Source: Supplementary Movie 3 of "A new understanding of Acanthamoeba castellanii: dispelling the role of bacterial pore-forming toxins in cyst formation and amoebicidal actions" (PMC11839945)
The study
The authors expose the free-living amoeba Acanthamoeba castellanii to many bacterial species, some of which make pore-forming toxins, and use imaging to test cyst formation, cell death, shape and motility of the amoebae. Mammalian macrophages are used for comparison.

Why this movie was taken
It is one of four movies, each with a different bacterium, used for single-cell tracking. Here A. castellanii (ATCC 30010) is infected with Vibrio anguillarum NB10 (MOI 200) in a salt solution. Imaging is label-free holographic microscopy (HoloMonitor M4), with no stain or fluorescent marker. It is a single panel, a tilted 3D view of one field. Colour and relief report optical thickness, from red (lowest, -2.4 µm) through black and grey to white (thickest, 15.9 µm). One image every 2 min for 3 h; printed clock 0:00 to 3:00 hrs; printed scale 0 to 200 µm. Filming began about 45 h after infection by the methods; the movie legend says 48 h.

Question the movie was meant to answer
How do individual amoebae move, if at all, during these 3 h with this bacterium?

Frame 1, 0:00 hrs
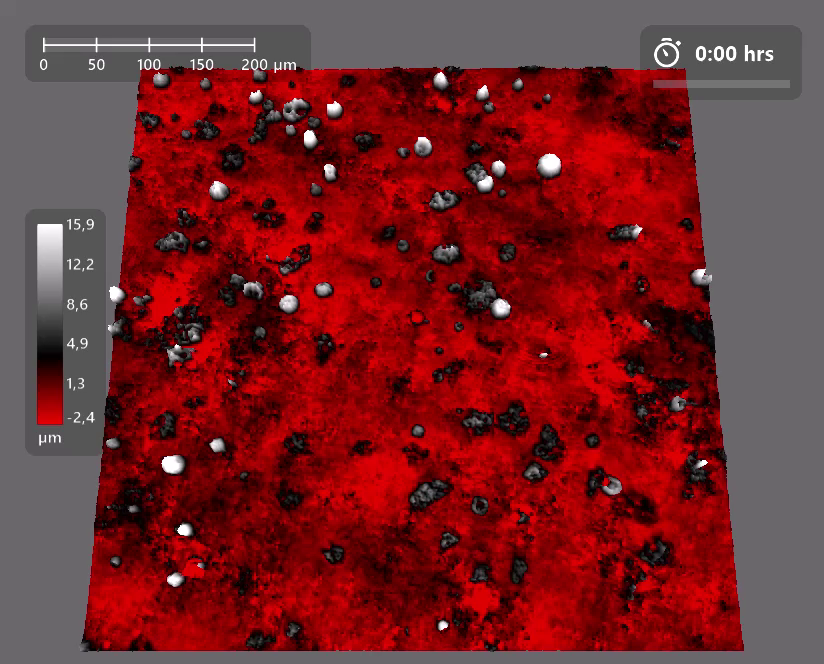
Acanthamoeba castellanii normally lives as a crawling trophozoite. Actin polymerization pushes out pseudopods and spiny acanthopodia, myosin pulls the body forward, phagocytosis takes in bacteria as food, and a contractile vacuole expels water. Under stress it can round up and build a cellulose-containing cyst wall. Here the prey may fight back: Vibrio anguillarum is a fish pathogen whose known haemolysins and RTX toxin can damage host membranes. A pore would let ions and water leak across the membrane, threatening volume control and the cytoskeleton. The movie asks whether amoebae can still move after about two days with these bacteria.

The population is already mixed. Some cells are compact, rounded and optically thick, many near the top of the scale, meaning their material is concentrated in a small footprint; they could be cysts, rounded trophozoites or dying cells. Many others are low, ragged and patchy, some ring-like, which fits either spread, vacuolated trophozoites or collapsed cells that have lost cytoplasm. The red pits inside a few bodies may be phase-reconstruction errors in thick cells, so I would not read them as holes. Individual bacteria are not clearly resolved. One frame cannot separate living from dead; sustained displacement and changing outlines would point to living, motile cells.

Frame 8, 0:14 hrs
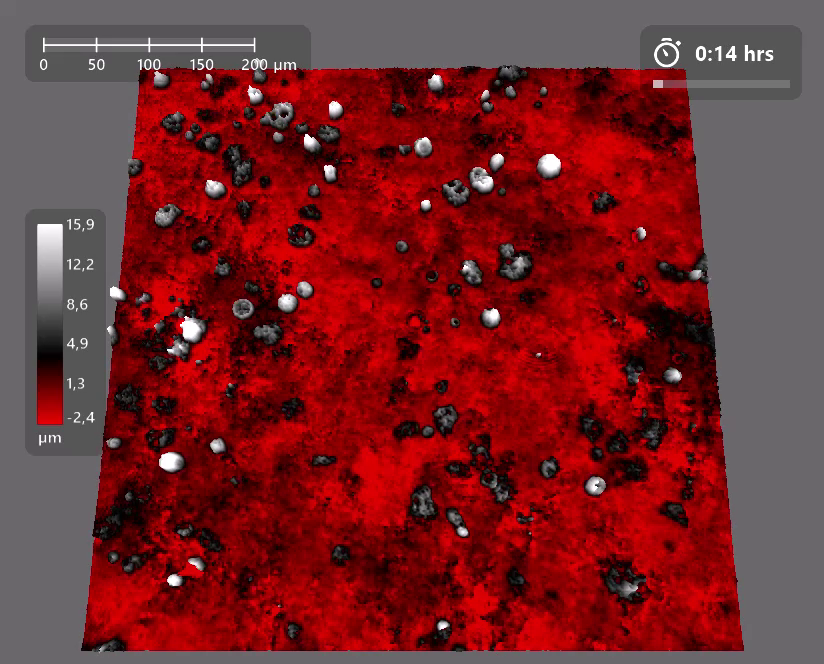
Many of the amoebae are still crawling, so about two days with V. anguillarum has not abolished motility. The low, ragged cells change outline and place within minutes: one that lay against a thick round cell near the middle of the field leaves it and probably travels about 40 µm within the first 8 min, while others in the lower right pull apart and re-form their edges. Movement in different directions argues against simple drift, and such remodelling needs ATP, working actin and myosin, and a membrane intact enough to hold ion gradients. This corrects my earlier option of collapsed cells, at least for the ones that move; their patchiness fits a thin, vacuolated trophozoite.

The thickest round cells behave differently. Several stay nearly fixed, and a few shift only slightly, some perhaps nudged by neighbours. They have stopped or nearly stopped crawling, but cysts, resting rounded trophozoites and dead cells remain possible. The pits and brightness in some round cells flicker between frames, so I do not read those as swelling or lysis.

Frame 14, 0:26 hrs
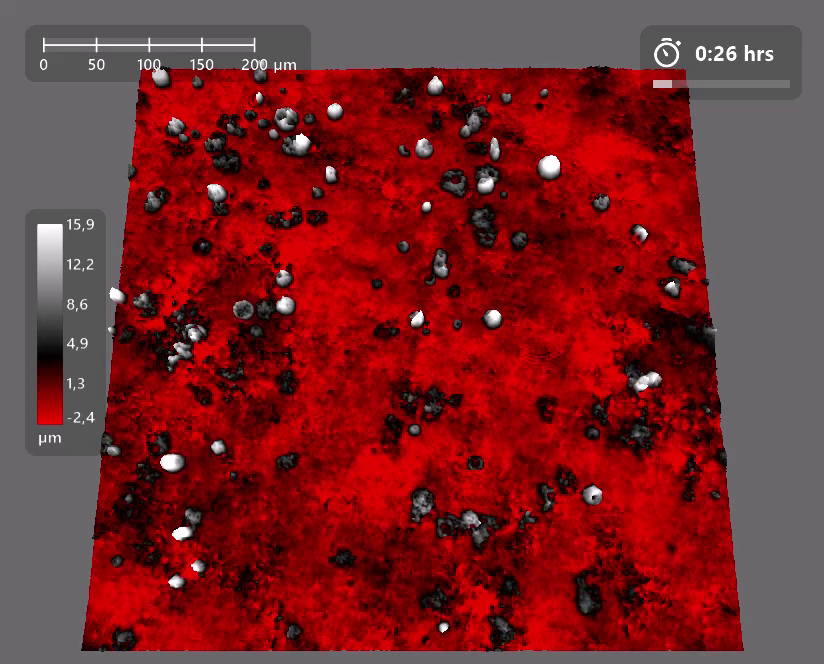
The low amoebae keep crawling, each on its own course, as expected if actin-driven protrusion and myosin contraction still work. Right of centre, a broad cell travels roughly 40 µm in 12 minutes away from a thinner neighbour that drifts off the opposite way, and a large cell near the lower right edge advances steadily while reshaping.

Contacts also form. In the lower centre, several low cells converge over about 10 minutes around a small, thick round body, until they form one irregular cluster with a thick spot inside. They may be clumping, probing a rounded neighbour or trying to engulf it; uptake is not resolved. On the right, a thick cell shifts nearly 20 µm toward a low neighbour, mostly in the first 4 minutes, then stays beside it, perhaps crawling or being pulled. Other thick cells stay almost fixed.

A thick cell that seems to appear mid-field was already there as a pit, supporting phase error rather than sudden rounding.

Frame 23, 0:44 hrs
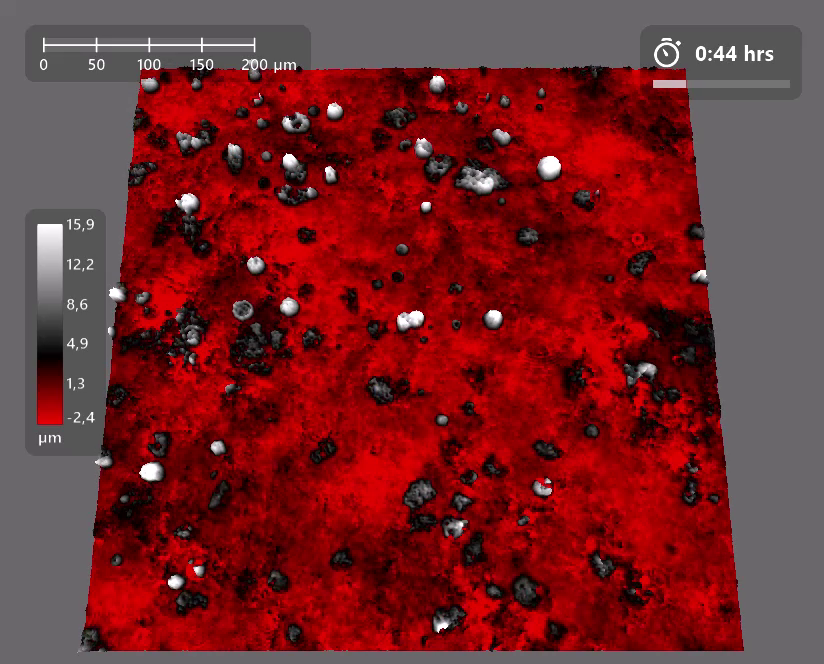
Some optically thick amoebae are also crawling, which revises my picture of the compact cells as nearly stopped. One, right of the lower-centre cluster, moves steadily toward it by roughly 45 µm in 18 minutes, from 0:34 with no neighbour touching it; one left of centre shifts about 25 µm, also partly alone. Other thick cells stay put, so drift is unlikely. Mature cysts do not crawl, so these two are probably compact trophozoites with working actomyosin. The stationary ones remain ambiguous.

Contact does not stop movement. In mid-field, an elongated amoeba travels about 50 µm by 0:36 to a thick round cell, then works its way round it from one side to the opposite side by 0:44, looking equally thick all the while. Its approach makes this a contact, not a division. The mobile partner is exploring a fixed one; it has perhaps rounded up, or overlap adds thickness.

The lower-centre cluster disperses within minutes, although one low cell stays attached to the small thick body. Near the far edge, low cells instead gather around another thick cell into a broad mass. Such loose, reversible contacts fit probing or clumping; engulfment remains unproven.

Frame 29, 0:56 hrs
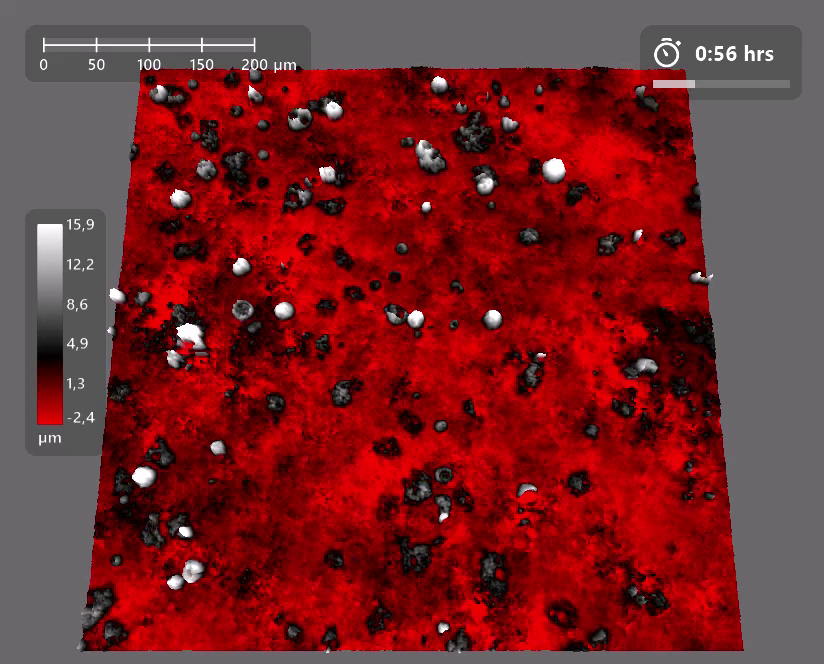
The amoebae can apparently switch between compact and flattened forms, which supports an active cytoskeleton rather than progressive encystment. In the mid-field pair, the mobile partner loses optical height around 0:48 and no longer touches the other by 0:50. A low amoeba lies close by in each following frame and is back against the thick cell by 0:54–0:56, so it is probably the former partner, spread out. A second low cell passes nearby, so I cannot be sure.

Crawling continues: a low mid-field amoeba travels steadily for about 35 µm, and another, nearer the right side, covers roughly 40 µm, mostly by 0:52. In the upper left, a thick body that had been beside a low amoeba since 0:36 shifts roughly 25 µm until it touches a stationary compact cell at 0:52; its brief loss of height at 0:56 is probably phase error. Toward the far edge, a broad low amoeba pulls away from a thick body, which barely moves, while another low cell joins a thick neighbour to form one elongated mass; fusion or uptake is unresolved.

The ring-shaped body left of centre and its round neighbour hardly move, so their viability remains uncertain. The abrupt thickness reversals in the left cluster are probably phase errors, not swelling or lysis.

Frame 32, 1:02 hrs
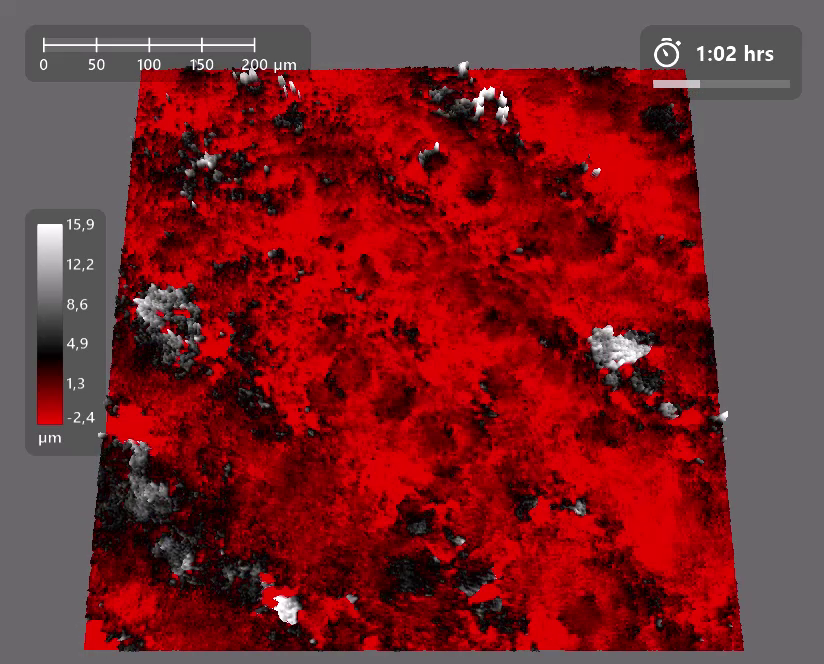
The amoebae are still crawling normally up to 1:00, and I see no biological event behind their sudden disappearance at 1:02. Lysis of every cell within 2 minutes, including the compact ones that had barely moved for an hour, would be extraordinary. The background breaks up with them, so focus or phase reconstruction has probably failed, and the large thick patches are not newly formed aggregates. Cell fate cannot be read here; the test is whether the same amoebae return.

Before that, contact may have moved a cell that was not crawling. The largest thick body, near the far edge, had stayed within about 2 µm of one spot since 0:00; once a low amoeba reaches its side at 0:56, it slides about 15 µm by 1:00. Pushing is the likeliest cause, though its own crawling is possible. A low amoeba near the left edge moves roughly 20 µm in 4 minutes toward a thick round cell, while another closes in from the opposite side, again suggesting contact or probing. In the mid-field pair, the low cell stretches to meet its thick neighbour. In the upper left, the thick body that arrived beside the compact cell is visible again at 0:58, so it is a neighbour that moved in, not a division. The ring-shaped body and its round companion stay put up to 1:00.

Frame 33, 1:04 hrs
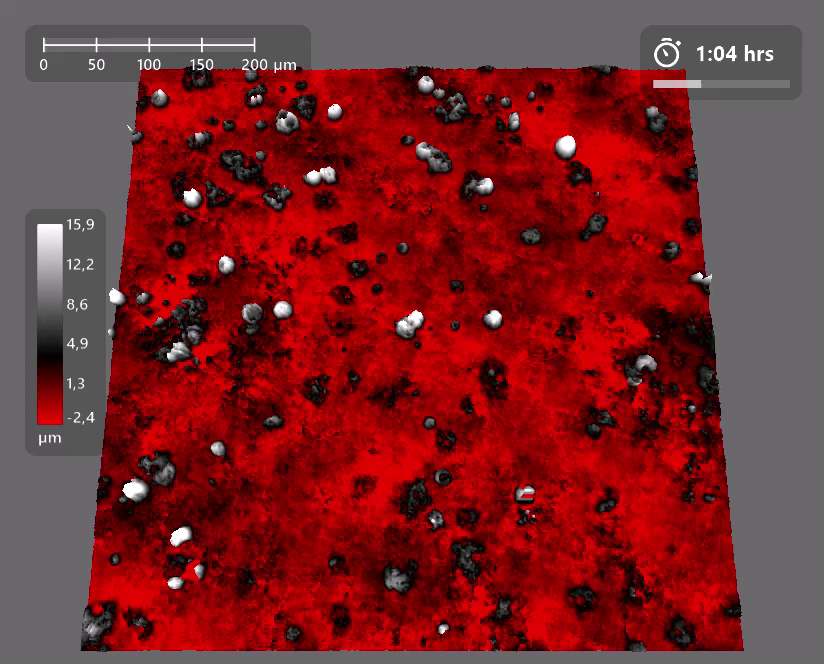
The amoebae were alive or dead as before; nothing happened to the population at 1:02. Two minutes later the compact and low cells are back as discrete bodies, most thick ones within a few micrometres of their earlier places. Mass lysis could not be undone in 2 minutes, and no population would disperse, aggregate and re-form in the same pattern, so this supports the optical failure I suspected. The large thick patches along the left side were not aggregates.

Two bodies did move across the gap while others stayed fixed, so this is not drift. The largest thick body near the far edge has slid roughly another 15 µm away from the low amoebae that touched it, and the ring-shaped body lies about 10 µm nearer its unmoved companion. Neither looked like a crawling cell before, so a push by a neighbour is likely for the first; I cannot see the cause of the second.

Some contacts persist. Near the left edge a broad, ragged amoeba lies beside the thick round cell. The upper-left thick body still touches its compact neighbour. The mid-field pair is now two touching thick lobes, so the low partner has perhaps contracted or partly overlapped its neighbour. The patchy left cluster remains unreliable.

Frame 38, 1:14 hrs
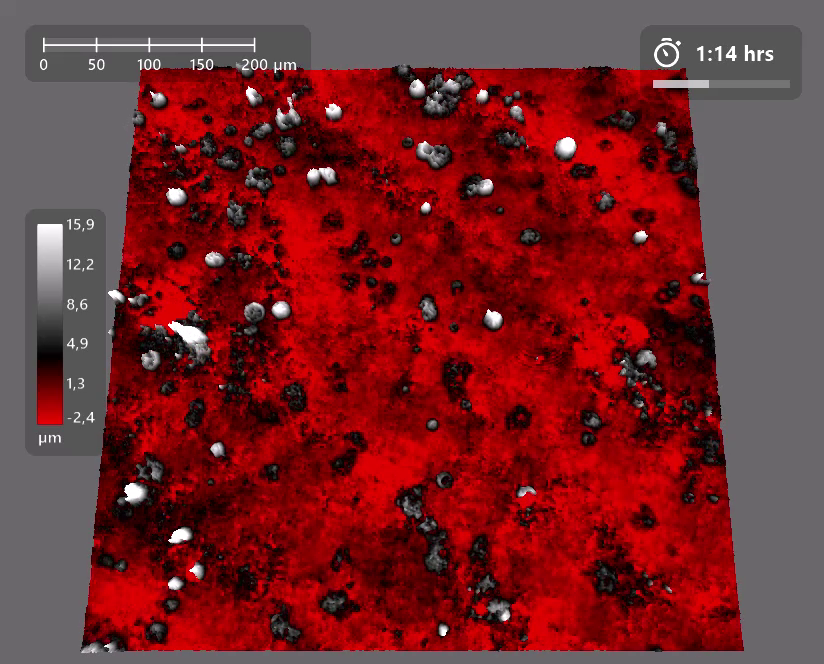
Crawling continues after the optical gap, so the surviving amoebae still have working actomyosin. In the lower centre, a broad low amoeba travels toward the near edge and then sideways, probably covering about 60 µm in 10 minutes, while compact bodies such as the ring-shaped one and its companion barely move. Nearer the near edge, another low amoeba comes into view by 1:08 with a small thick body at one end, which stays with it to 1:14; it may be attached or part of the cell.

Contact also re-forms where the cluster had dispersed. A low amoeba moves about 30 µm toward the small thick body beside another low cell, and by 1:12 the three make a chain that persists at 1:14. This is recruitment of existing cells, whether by probing, adhesion or chance; uptake is still not shown.

In the mid-field pair, the mobile partner again crosses its thick neighbour: it lies on the near side at 1:04, overlaps it at 1:08, touches the far side by 1:12 and remains alone as a lower body at 1:14. The thick neighbour is reduced at 1:10 and 1:14 to a faint ring in the same place, so it has probably not moved, fused or burst; phase reconstruction failed there. Elsewhere a stationary thick body loses height at 1:10 and regains it by 1:12 in the same way. Height changes in that pair are therefore weak evidence of flattening.

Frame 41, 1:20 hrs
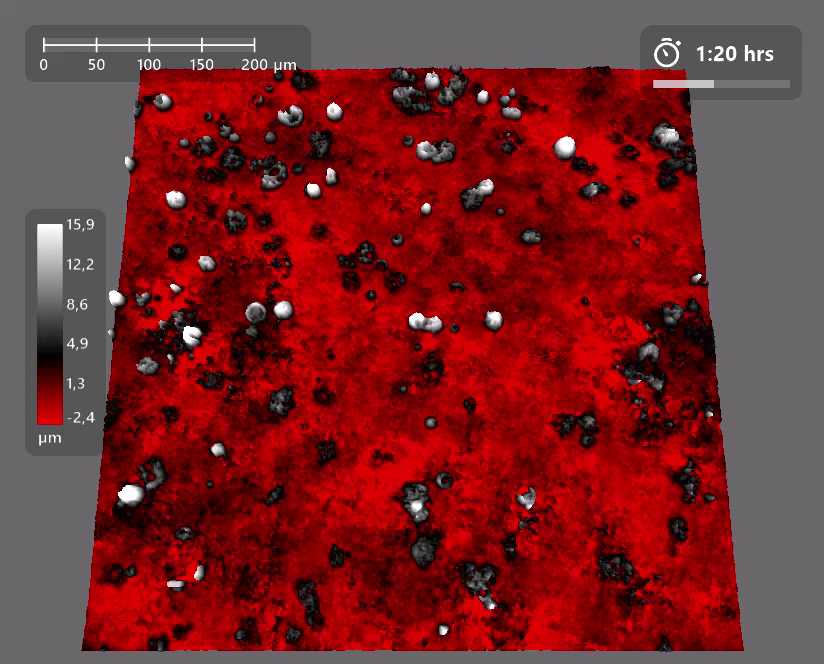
The amoebae continue crawling and making reversible contacts, and the mid-field pair confirms that one partner is fixed and the other mobile. The thick member returns at 1:18 exactly where a faint ring stood at 1:16, so it had stayed put while phase reconstruction failed. Its low partner touches it again by 1:20. Repeated return to one spot could mean adhesion or probing of a rounded neighbour; chance is possible.

In the upper left, two thick cells in contact at 1:16 stand apart by 1:18, one having shifted roughly 15 µm. It is the body that had joined its stationary neighbour earlier, so they part as separate cells, not as daughters. The lower-centre chain loosens too: one low amoeba rounds its outline and separates, while the other keeps a thick spot from 1:18 where the small thick body had lain, so the spot is probably that body, attached or overlapped. Nearby, another low amoeba elongates and travels about 25 µm with a small thick body at its trailing end, so protrusion and contraction persist even with an apparent load. The ring-shaped body and its companion remain stationary.

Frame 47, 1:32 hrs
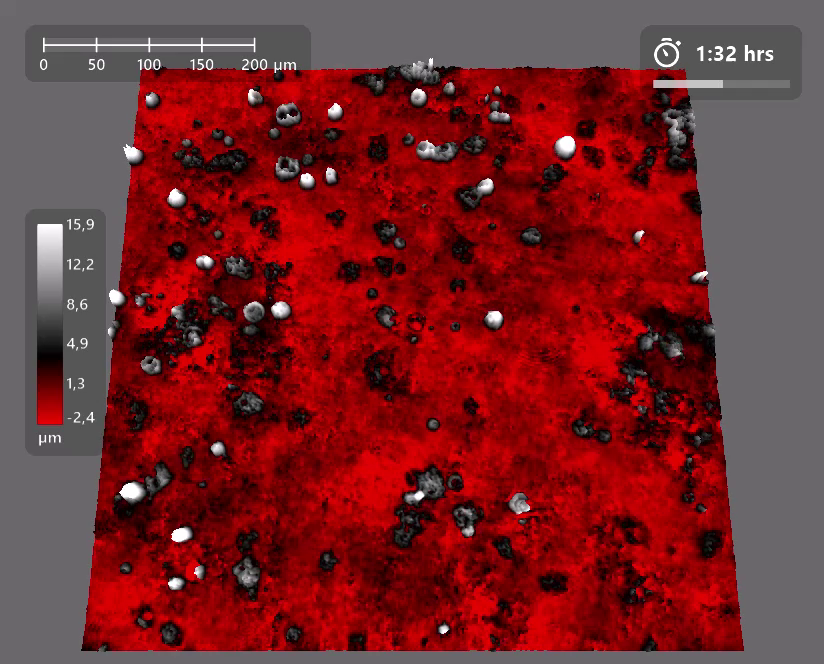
The amoebae are still crawling actively at roughly 4–5 µm/min, so coordinated protrusion and rear contraction have not run down. In the lower left, a low amoeba travels some 55 µm steadily toward the left. A mid-field amoeba elongates by 1:22–1:24, then moves sideways for a total of about 50 µm.

The lower-centre cluster is gathering again: one low cell rejoins the small thick body by 1:24, while another approaches steadily over about 55 µm. This second amoeba drags its own small thick body at the trailing end, visible in every frame through 1:32, as an adherent particle held at the rear of a polarized cell would be; a thick tail of the same cell is possible. Repeated joining hints at adhesion or a local attractant, but chance encounters could do the same and uptake is still unseen.

In the upper left, a broad ring-like amoeba contracts from 1:22 into a thicker, smaller body against a thick neighbour. I could follow it throughout, so this is better evidence of reversible compaction than the mid-field pair, though it is not evidence of encystment. In that pair, the thick member fades to a ring in the same place, again probably phase failure, while a low amoeba, likely its partner, now stands apart on the opposite side. The ring-shaped body and its companion remain essentially immobile.

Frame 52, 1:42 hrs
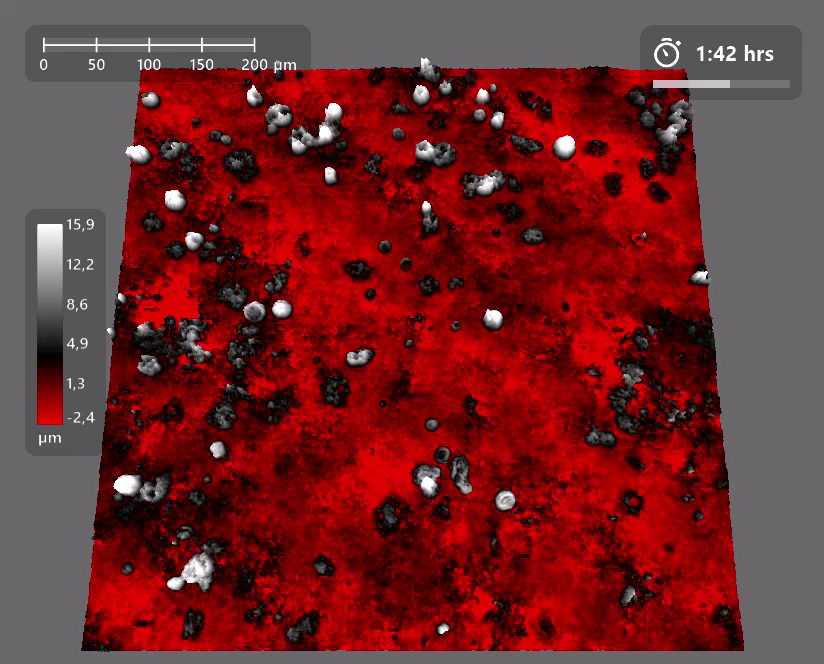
The amoebae still combine crawling, reshaping and contact. In the upper left, the amoeba that had compacted against a thick neighbour is now on the move, and the neighbour moves with it: the thick body shifts about 50 µm toward the far edge between 1:32 and 1:42, touching or close to the amoeba all the way. They pass a third thick body, which they touch at 1:36–1:38 and leave behind in its old place. This supports reversible compaction in a living trophozoite over encystment. The neighbour may be pulled or pushed through adhesion, or be crawling itself.

In mid-field, a low amoeba thickens by 1:34, touches a flatter amoeba at 1:36, then stretches and leaves; each travels about 40–50 µm, so the contact did not stop them. The lower-centre cluster swaps members: one low cell departs while the amoeba with the trailing thick body comes in beside the small thick body's group.

In the lower left, a low amoeba advances gradually onto two thick bodies, giving one thick mass by 1:42. Overlap or clumping is likelier than fusion, and engulfment is unproven. The sudden height gain may be partly phase error, since a nearby stationary body drops out by 1:40. The ring-shaped body and its companion remain immobile.

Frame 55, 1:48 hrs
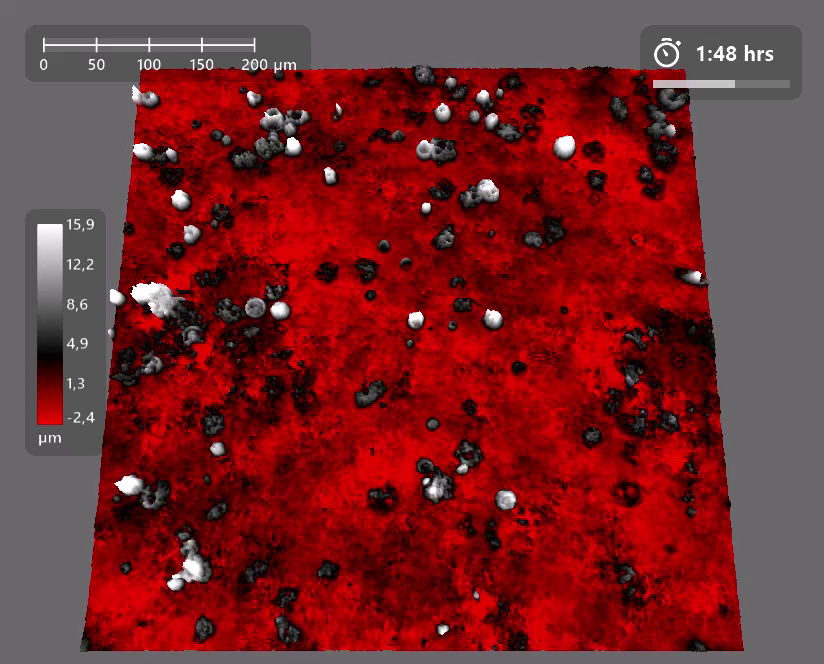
The amoebae still crawl, touch and part, and the contacts look like passing adhesion rather than fusion. The elongated amoeba left of the mid-field pair advances steadily toward the near edge, about 35–40 µm in 6 minutes while keeping its long shape, as expected if protrusion and rear contraction are coupled. Right of centre, a low amoeba joins a compact neighbour by 1:44, and by 1:48 two bodies stand side by side, so it has probably crawled over or past it.

In the upper left, the chain pulls together against a ring-like neighbour by 1:46, then loosens into several distinct bodies by 1:48, joined by a low cell nearby. In the lower left, the thick mass splits into two bodies at 1:44–1:46 and touches again by 1:48, which weakens fusion or complete uptake.

The thick mid-field cell returns at 1:46 where only a ring had stood, again supporting phase failure. The sudden tall mass in the left cluster is probably also an error.

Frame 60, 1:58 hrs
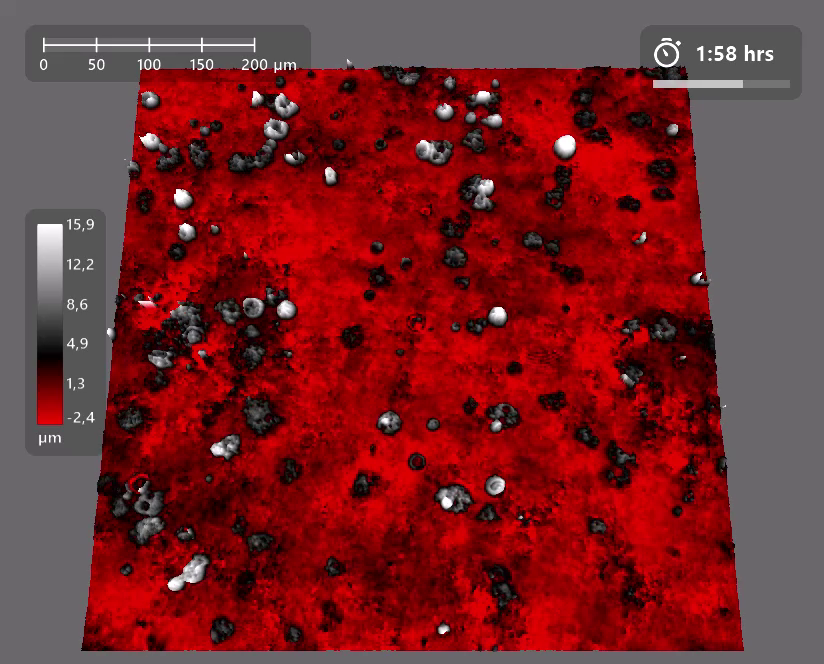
The amoebae still crawl with repeated contraction and extension, so the cytoskeleton remains active. The elongated amoeba left of the mid-field pair compacts by 1:50, lengthens at 1:54 and rounds again as it moves roughly 30 µm. A nearby broad amoeba travels steadily as well. This supports reversible shape change over encystment.

The amoeba with the small thick body leaves the lower-centre cluster and moves away about 50 µm, the body trailing at its rear in every frame. It held the same rear position when this amoeba arrived by 1:32, so the two are linked, and chance overlap is excluded. An adherent particle or cell at the rear is likeliest; a thick tail is possible, and the contents are unknown. In the left half, a low amoeba advances progressively onto a nearly stationary small thick body until the two look like one mass at 1:58. Engulfment is possible; overlap is not excluded.

In the lower left, an amoeba leaves the chain for a ring-like neighbour, drawing out a narrow connection to a small body at 1:56 that is gone by 1:58, perhaps a stretched adhesion. The ring-shaped body and its companion stay immobile.

